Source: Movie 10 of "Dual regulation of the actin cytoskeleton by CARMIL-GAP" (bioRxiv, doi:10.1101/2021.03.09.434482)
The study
CARMIL-GAP is a scaffold protein with a CPI domain, which binds the actin-filament regulator Capping Protein, and a GAP domain, which acts on the small GTPase Rac1a. The authors delete the gene in Dictyostelium strain AX3, put back normal or mutant versions, and test phagocytosis, motility and aggregation.

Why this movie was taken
It is one of a set of streaming assays, in which starved amoebae are filmed as a population during cAMP-guided aggregation. The cells here are knockout line M1 expressing GFP-tagged CARMIL-GAP with a CPI mutation (arginine 989 to glutamate, which blocks Capping Protein binding). Single greyscale panel at low magnification; the imaging mode is not stated and brightness should not be read as GFP level. The printed clock runs from 00:00 to 16:59, read as hours:minutes. The caption says one image every 10 min for 17 h, but 351 frames imply about 2.9 min. No scale bar in the frames.

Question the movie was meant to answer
How does a population of these cells behave during starvation, and with what timing?

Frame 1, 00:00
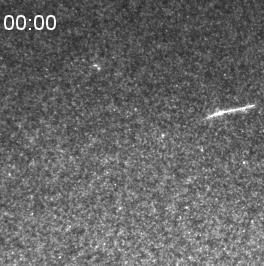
The system is a lawn of Dictyostelium amoebae that have lost their food and must change from solitary feeders into a multicellular body. In wild-type cells, starvation switches on the genes for cAMP signalling over several hours: the surface receptor cAR1, the adenylyl cyclase ACA and a secreted phosphodiesterase. Cells then relay cAMP pulses every few minutes, crawl up each passing wave by building Rac-driven actin at the front, and adhere head to tail in streams that converge on mounds.

CARMIL-GAP could act on that actin machinery in two ways, through Capping Protein, which stops filament growth at barbed ends, and through Rac1a, whose GTP hydrolysis it promotes. These knockout cells carry a version that cannot bind Capping Protein but should keep its GAP domain, so the assay asks whether the population can still aggregate on schedule without that interaction.

At clock zero the population is still unaggregated: the close-up shows an even, fine-grained carpet with no streams, clearings or mounds. Individual cells are barely resolved, so their shape and polarity cannot be judged. The single straight, sharp-edged streak is probably a fibre or scratch rather than a stream, since nothing around it is organised toward it.

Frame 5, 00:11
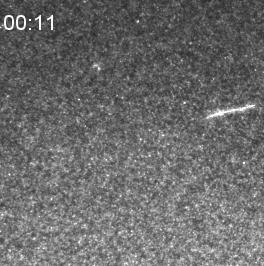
The population stays unaggregated over these 11 minutes: the amoebae still form an even carpet, with no bands, clearings or streams. That is expected this early if the clock starts near the onset of starvation, because wild-type cells need hours to build up cAR1 and ACA. It therefore says nothing yet about losing Capping Protein binding.

Most of the lawn's fine grain keeps its place from one image to the next, under a flicker that is mostly image noise, so the population shows no shared movement. Vegetative amoebae typically crawl several micrometres a minute, but single cells are barely resolved, and short individual wanderings could leave this grain almost unchanged. No travelling bands of the kind produced by synchronised cAMP responses appear, although images about 3 minutes apart would sample such waves only coarsely.

The bright streak keeps its place and shape, which supports reading it as a fibre or scratch.

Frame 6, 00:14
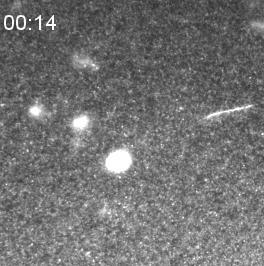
The amoebae have most likely not begun to aggregate, even though three compact bright bodies have appeared among them within about 3 minutes. A mound is built by cells crawling in from a surrounding territory. Even chemotaxing wild-type cells, at roughly 10 micrometres a minute, would cover only a few cell lengths in this time. The lawn right beside the bodies is still an even carpet, with no clearing or incoming stream to show where recruited cells would have come from, and cAMP relay normally takes hours of starvation to develop.

The bodies are more probably condensation, clumps that drifted in or a lighting artefact. The fixed streak also looks thinner and sharper, so focus or illumination probably changed as well. Whether the bodies persist and draw in neighbouring cells will test this. For now they should not be counted as early aggregation, or as an effect of losing Capping Protein binding.

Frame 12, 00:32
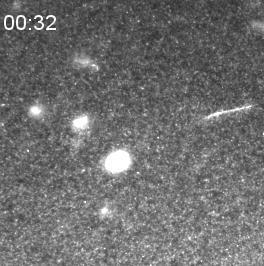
The amoebae remain an unaggregated lawn, which fits cells that have not yet built a working cAMP relay about half an hour into the recording. The carpet stays even, with no travelling bands, streams or clearings, and its fine grain largely keeps its pattern over these 18 minutes, so no shared movement toward any point has begun.

The three bright bodies are not acting as aggregation centres. Over 18 minutes they hold their positions and barely change in size, and the lawn beside them neither thins nor points toward them. A centre drawing in cells should grow at its neighbours' expense, although saturation would hide changes inside the largest body. Their persistence argues against a passing lighting flicker and leaves settled clumps, condensation or objects revealed by the change of focus. A fainter spot below the largest body looks a little more compact, but its brightness fluctuates too much to call it a forming clump.

It is still too early to see any effect of losing Capping Protein binding.

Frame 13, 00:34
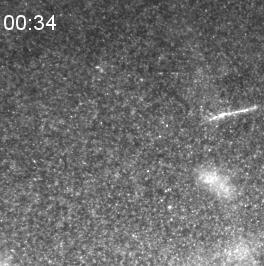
The amoebae are still a dispersed, unaggregated lawn, and the bright bodies among them were not mounds. All three, with the fainter spot below them, vanish within about 3 minutes, and the lawn where they stood is the same even carpet as its surroundings. Dispersing mounds would leave dense patches of cells crawling outward, and amoebae move only a few cell lengths in this time. This weakens the earlier suggestion of settled clumps and favours condensation or reflections above the cells, perhaps removed when the dish was handled. The streak has shifted slightly, which fits a small movement of the dish or camera, so changes in the lawn's grain across this step cannot be read as cell migration.

The new diffuse glows have soft edges and no streams or clearings around them, so they too are probably optical rather than gathering cells. Nothing here bears on the loss of Capping Protein binding.

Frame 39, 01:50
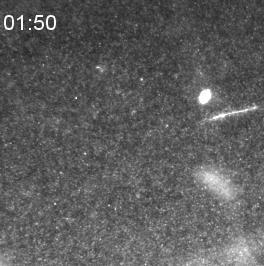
The amoebae remain a dispersed lawn nearly two hours in, with no streams, clearings or mounds. This is still compatible with a normal schedule: wild-type cells usually need several hours of starvation to build a cAMP relay strong enough to draw neighbours in. The lack of Capping Protein binding therefore has no readable consequence yet.

The compact bright body is almost certainly not a group of cells. Once it appears, it glides toward the streak as one unit, fast at first and then ever more slowly, turning slightly, and the lawn it crosses shows no trail or gap. A mound would grow by recruitment, and a migrating slug normally forms only after aggregation. A drifting bubble or a shifting reflection fits better.

The diffuse glows stay in place without drawing in cells. The lawn's grain becomes somewhat softer and less speckled, perhaps because cells are settling or flattening, but a change in focus or lighting could do the same.

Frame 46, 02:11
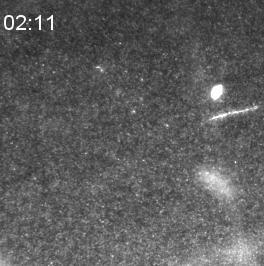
The amoebae are still a dispersed lawn at just over two hours, and nothing in the population has visibly changed over these 21 minutes. No streams, clearings or travelling bands have formed. Wild-type cells would typically still be building up cAR1 and ACA at this stage, so the lack of Capping Protein binding still cannot be judged.

A few small spots and the streak hold their positions, so the dish is now steady. The surrounding grain also keeps much of its pattern, under a flicker that is mostly image noise, so the cells are probably staying close to where they settled and certainly share no direction of movement. The stationary spots gain no neighbours, so they are probably debris rather than early centres.

The bright body keeps its compact form and drifts at a nearly even pace, now roughly along the streak rather than toward it; the slowing noted earlier has not continued. It still leaves no trail and recruits no cells, so a bubble or moving reflection remains more likely than a cell mass.

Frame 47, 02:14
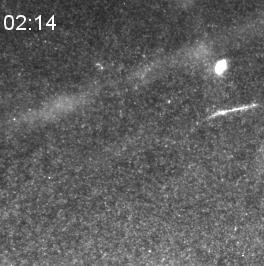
The amoebae are still a dispersed lawn, and the abrupt change in these 3 minutes is most likely a disturbance of the dish or its lighting, not the start of signalling. The streak and the small curved fleck shift together by a small amount, as objects fixed to the dish would. The bright body jumps about ten times farther, away from the streak, so it is not anchored to the cell layer; this strengthens the bubble or reflection reading. The elongated glow disappears without leaving dispersing cells behind.

The new hazy bands across the lawn could be mistaken for a cAMP wave, since synchronised shape changes can alter how cells scatter light. A real wave should travel and recur every several minutes, which one image cannot show, and the simultaneous jump makes an optical cause likelier.

Several of the stationary spots called debris have also gone, so they were probably not fixed to the dish. Losing Capping Protein binding still has no readable effect.

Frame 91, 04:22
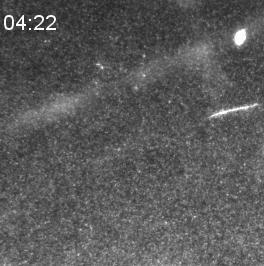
The amoebae are still an unaggregated lawn at 04:22, an even carpet with no streams, clearings or mounds. The population is now nearing the age at which starved wild-type cells often begin relaying cAMP and streaming, commonly around 4 to 6 hours or later, depending on density and substrate. The absence of streams is therefore not yet a delay: in the authors' wild-type film the lawn is also still without streams or a centre at about this clock time. The cells may be building up cAR1 and ACA, but no rhythmic brightening that would report synchronised responses to cAMP rises clearly above the noise, and the lawn shows no collective drift.

The hazy bands stay in place for two hours, which rules out the travelling cAMP wave considered earlier. They neither narrow nor draw in cells, so they are not forming streams and are probably uneven lighting or reflection.

The bright body moves away from the streak, steadily slowing, without changing shape, leaving a trail or recruiting cells, so it still behaves like a bubble or reflection. Losing Capping Protein binding has no readable effect yet.

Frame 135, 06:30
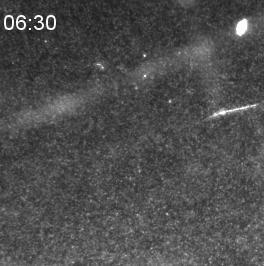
The amoebae are probably beginning to signal together, although they still form no streams, mounds or clearings at 06:30. Faint pulses of brightness sweep the lawn about every 10 minutes, moving toward the side where the streak lies, and they rise above the noise mainly within this interval. Because one cycle spans most of the field and its phase shifts smoothly from place to place, it is not a lighting flicker. In other work such waves arise because cells change shape in step with cAMP pulses, typically every 5 to 10 minutes [PMC4938087], so the relay seems to be working, if weakly.

The signal does not yet move the cells measurably: the grain of the lawn shows no net drift. In the authors' wild-type film, cells already form a wide radial fan by about 06:00, so this population is late at gathering, though different films may not start at exactly the same point of starvation.

The lawn's fine speckle also softens into a coarser grain, which could be cells elongating or beginning to adhere, but the lawn dims over the same period, so lighting may explain it. The hazy bands stay put, and the bright body creeps on without recruiting cells.

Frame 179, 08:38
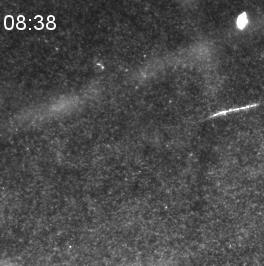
The amoebae have begun to migrate together, before any stream or mound exists at 08:38. From roughly 07:15 the lawn's grain drifts away from the streak's side, at about 1% of the field's width per hour, while the streak itself stays still. Over the same period brightness waves, 9 to 10 minutes apart, cross the lower lawn in the opposite direction, toward the streak. Cells creeping against passing waves is what chemotaxis toward a cAMP source predicts, since each cell moves up the rising front and little while it falls. The source probably lies on the far side of the field, opposite the streak.

From about 07:54 a darker strip develops in the cell carpet beside the near end of the streak and deepens in place. It is probably thinned lawn, left as cells move off and are not fully replaced from behind the streak. No dense band has yet gained the missing cells.

By this clock time the authors' wild-type cells have drawn into thick streams, and knockout cells given the normal scaffold have long streams too, so this population is clearly late. The bright body still creeps on, recruiting nothing.

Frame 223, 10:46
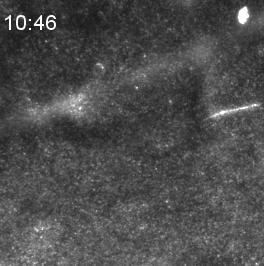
The amoebae are beginning to gather, and cAMP signalling appears to organise it. Waves of brightness, now 14 to 15 minutes apart, run from the far corner of the lower lawn up through the haze near the curved fleck, and toward the end of the interval their fronts seem to pivot beside a new patch there. In other populations such rotating waves become the dominant aggregation centres [PMC10027319]. Early on, cells beyond the haze drifted away from the streak's side with the rest; by 10:46 they have turned toward the patch.

From about 09:42 bright grains appear within the formerly smooth haze, and the lawn beside it darkens. Both changes strengthen, and by 10:46 the grains form a loose, coarse patch. A second, fainter patch develops far from it, in the lower lawn. Brightening beside emptying, with cells moving in, is what local recruitment predicts, although rounding or piling up would also scatter more light.

The dark strip deepens and extends past the streak's near end, as expected if the lawn there keeps drifting off.

No distinct streams or compact mounds exist yet. Onset near 10 hours is late beside the wild-type film, where a centre shows by about 5 hours, but the GAP-competent, Capping Protein-blind scaffold does not prevent early gathering.

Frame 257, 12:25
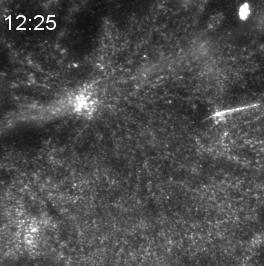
The amoebae are now clearly aggregating under travelling waves. Brightness waves about 15 minutes apart turn around the upper centre as a spiral and spread outward through the surrounding lawn; a second, weaker spiral turns the other way at the lower centre. They probably report cells changing shape together as cAMP passes. By about 12:00 the upper centre's waves have replaced the earlier ones across the mid-lawn, and the cells there turn to match, from drifting away from the streak's side to creeping toward that centre, against the waves.

Between 10:46 and about 11:53, the loose patch near the curved fleck draws into a compact, bright centre. Meanwhile dark clearings open or deepen on either side of it, and from 11:53 faint grainy files in the lawn point toward it. The lower patch condenses more slowly, becoming distinct by 11:53 and brightest at 12:25. Cells also seem to collect at the streak's near end, with short files below it, so several centres are probably dividing the lawn into territories.

These centres remain grainy, not smooth mounds, and the streams are short. Directed gathering evidently does not require CARMIL-GAP to bind Capping Protein, but it comes hours later than in the authors' wild-type and normal-scaffold rescue films, which already have long streams by about 8 hours.

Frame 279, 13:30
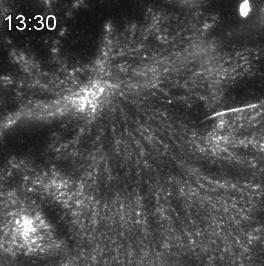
The cells have moved from local gathering to long-range streaming. From about 12:58 the lawn facing the upper centre becomes combed into fine files, and by 13:30 these form a fan reaching deep into the lower lawn. Waves about 14 minutes apart, with crests roughly a quarter of the field apart, run outward through this fan while its cells creep inward at about 1% of the field's width per hour. Many cells have probably polarised up these shared cAMP waves, with Rac-driven actin at their fronts, and are lining up head to tail as each relays the signal to those behind. The centre broadens and gains a thick arm on its far side as its flanking clearings darken. The haze on its other side is now grainy and sharply bordered, so that part is probably a broad stream rather than optical.

The lower centre first loosens, then tightens after 13:18. A widening cleft separates it from a thickening bank of cells and lies about where the waves of the two centres meet, so it probably marks a boundary between territories. The cells at the streak's tip were not a stable centre: that tip clears while a patch below it grows.

The authors' knockout film shows no such streams in about 17 hours, so the scaffold restores coordinated streaming without binding Capping Protein.

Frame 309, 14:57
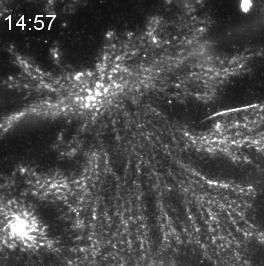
The two centres now diverge: the lower one consolidates while the upper one loosens into small clusters. The fan is most finely combed at about 13:59 to 14:13. Its files then gather into fewer strands with dark gaps between them, probably as cells adhere to neighbours and follow cAMP released from their rears. Over the same period the cells below the streak condense into a tapering stream.

From about 14:13 the upper centre resolves into rounded, bright clumps, and by 14:57 these are more spread out, while the fan nearest them is dimmer and less aligned. Its signal has not failed, however: waves still sweep outward through the fan, and the fan's cells still creep inward only slightly more slowly than before. Weak adhesion within the mass, or several small groups signalling locally, could explain the clumps, and a pause before regrouping is possible.

The rhythms of the centres separate too. Waves around the lower centre come about every 12 to 13 minutes, while those in the fan slow to about 17. The lower centre tightens and gains short radial files, so cells can still converge compactly.

The mutant scaffold thus permits streaming. Streams in the authors' wild-type film also fragment later, so the breakup need not come from losing Capping Protein binding.

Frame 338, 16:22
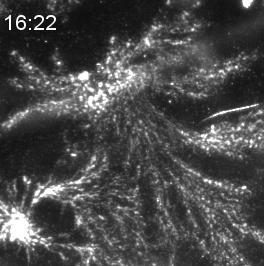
The lower centre is now capturing cells that had been lined up toward the upper one. From about 15:12 the bank beyond the cleft condenses into a branching stream pointing at the lower centre. After 15:38 the nearest fan files turn sideways to feed it, and by 16:22 a second branched stream approaches from below the clearing. The cells are probably repolarising toward a more frequent cAMP source, moving their Rac-driven actin fronts to a new side: the lower centre was already cycling faster than the fan by 14:57, and in excitable populations the faster source pushes the collision line toward its rival [PMC4938087]. Its own waves are too faint now to test this directly. The cleft was therefore not a lasting territory boundary. A small clump across the clearing brightens until about 15:38, then loosens, perhaps losing its cells to these streams.

The upper centre stays clumpy, with one cluster rounding up at its edge, but outward waves about 16 minutes apart still cross the remaining fan, which sharpens toward it again. Without Capping Protein binding by the scaffold, the cells can still reorient and stream, yet no smooth mound is evident at 16:22.

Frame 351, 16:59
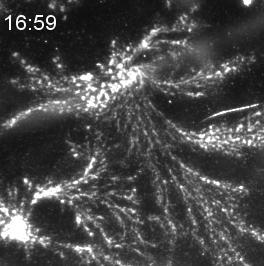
The cells are pulling into tighter streams, and the upper centre is regrouping rather than dispersing. From about 16:42 its clumps on the fan side brighten and draw together into a focus, and by 16:59 files from the formerly hazy side curve into it. This favours the pause before regrouping that I raised at 14:57. The rest stays clumpy, with several clumps outlining a small ring, so one part has probably become the stronger cAMP source.

The fan and the stream below the streak narrow into discrete strands with darker gaps, as expected when cells adhere and follow one another. Between the two centres, strands bend and loop, perhaps because cells there receive competing signals. The lower centre's short radial files shorten as it becomes more compact, but saturation hides whether it is a true mound.

Over 17 hours, these cells gather from about 10 hours and stream widely by 13, so the scaffold's Capping Protein binding is dispensable for both. The authors' knockout cells make only small clumps in about the same time, whereas wild-type cells form a fan by about 6 hours. The mutant scaffold therefore restores streaming but not its schedule, and the recording ends mid-aggregation.

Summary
Starving Dictyostelium amoebae become multicellular by relaying cAMP: each cell senses it, crawls toward it with Rac-driven actin at its front and releases more for the cells behind. Here the cells carry CARMIL-GAP that cannot bind Capping Protein. They stayed an even lawn for over seven hours, but faint brightness waves about 10 minutes apart crossed it from roughly 04:22 to 06:30 onward, and from about 07:15 the cells crept together against them. From about 09:42 grains of cells gathered beside emptying lawn, and by 12:25 two main centres had formed, each with spiral waves turning about it every 15 minutes or so. Around 13:00 to 13:30 cells over a wide area lined up into a fan pointing at the upper centre, and its files then merged into fewer strands, probably through adhesion. From about 14:13 the upper centre loosened into clumps while the lower one tightened and, after 15:12, drew in cells that had faced its rival. From about 16:42 the upper clumps partly regrouped. At 16:59 streams still fed both centres, and no smooth mound was evident. The waves, the drift and the arrangement of cells were seen; cAMP, actin and adhesion are inferred.

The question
The movie answers this well when set beside its companion films: an even lawn (00:00 to 06:30), weak waves (04:22 to 06:30), collective drift by 08:38, gathering from about 10 hours (10:46, 12:25), wide streaming by 13:30 and unfinished aggregation at 16:59. In the authors' films wild-type cells show a fan by about 6 hours, knockout cells given the normal scaffold stream by about 8, plain knockout cells make only small clumps by about 17, and cells with a GAP-mutant scaffold do not stream. Blocking Capping Protein binding therefore leaves the scaffold able to restore streaming, but hours late. Each condition is one field, clock zero may not be the same point of starvation, and the stated imaging interval disagrees with the frame count. Bright drifting bodies and hazes in early frames were probably optical and do not count as aggregation.

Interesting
First, the waves slow as aggregation proceeds, from about 10 minutes apart to 14 to 17. Elsewhere they recur every 5 to 10 minutes [PMC4938087] and become more frequent toward aggregation [PMC10027319], and the authors' wild-type film shows a rhythm near 6 minutes. Damaging actin with latrunculin also lengthens the period [PMC4938087], so altered actin could feed back on relay. I am confident of the waves, unsure of the cause. Film a cAMP reporter every 10 to 20 seconds in matched strains and measure cAR1 and ACA expression.

Second, cells facing one centre turned to feed the other (15:12 to 16:22), so territories remain negotiable late in streaming. By 14:57 the capturing centre was cycling every 12 to 13 minutes against about 17 in the fan, so the faster source may win. I am confident of the redirected files, moderately so of the cause. Place a cAMP pipette pulsing at chosen intervals between centres.

Third, the upper centre broke into rounded clumps, one group outlining a ring, and its focus re-formed nearer the fan (12:25 versus 16:59), while waves kept crossing the fan. Weak cohesion or several local cAMP sources could explain this. I am confident of the breakup, unsure of its cause. Measure cell adhesion and track sparsely labelled cells in the centre.

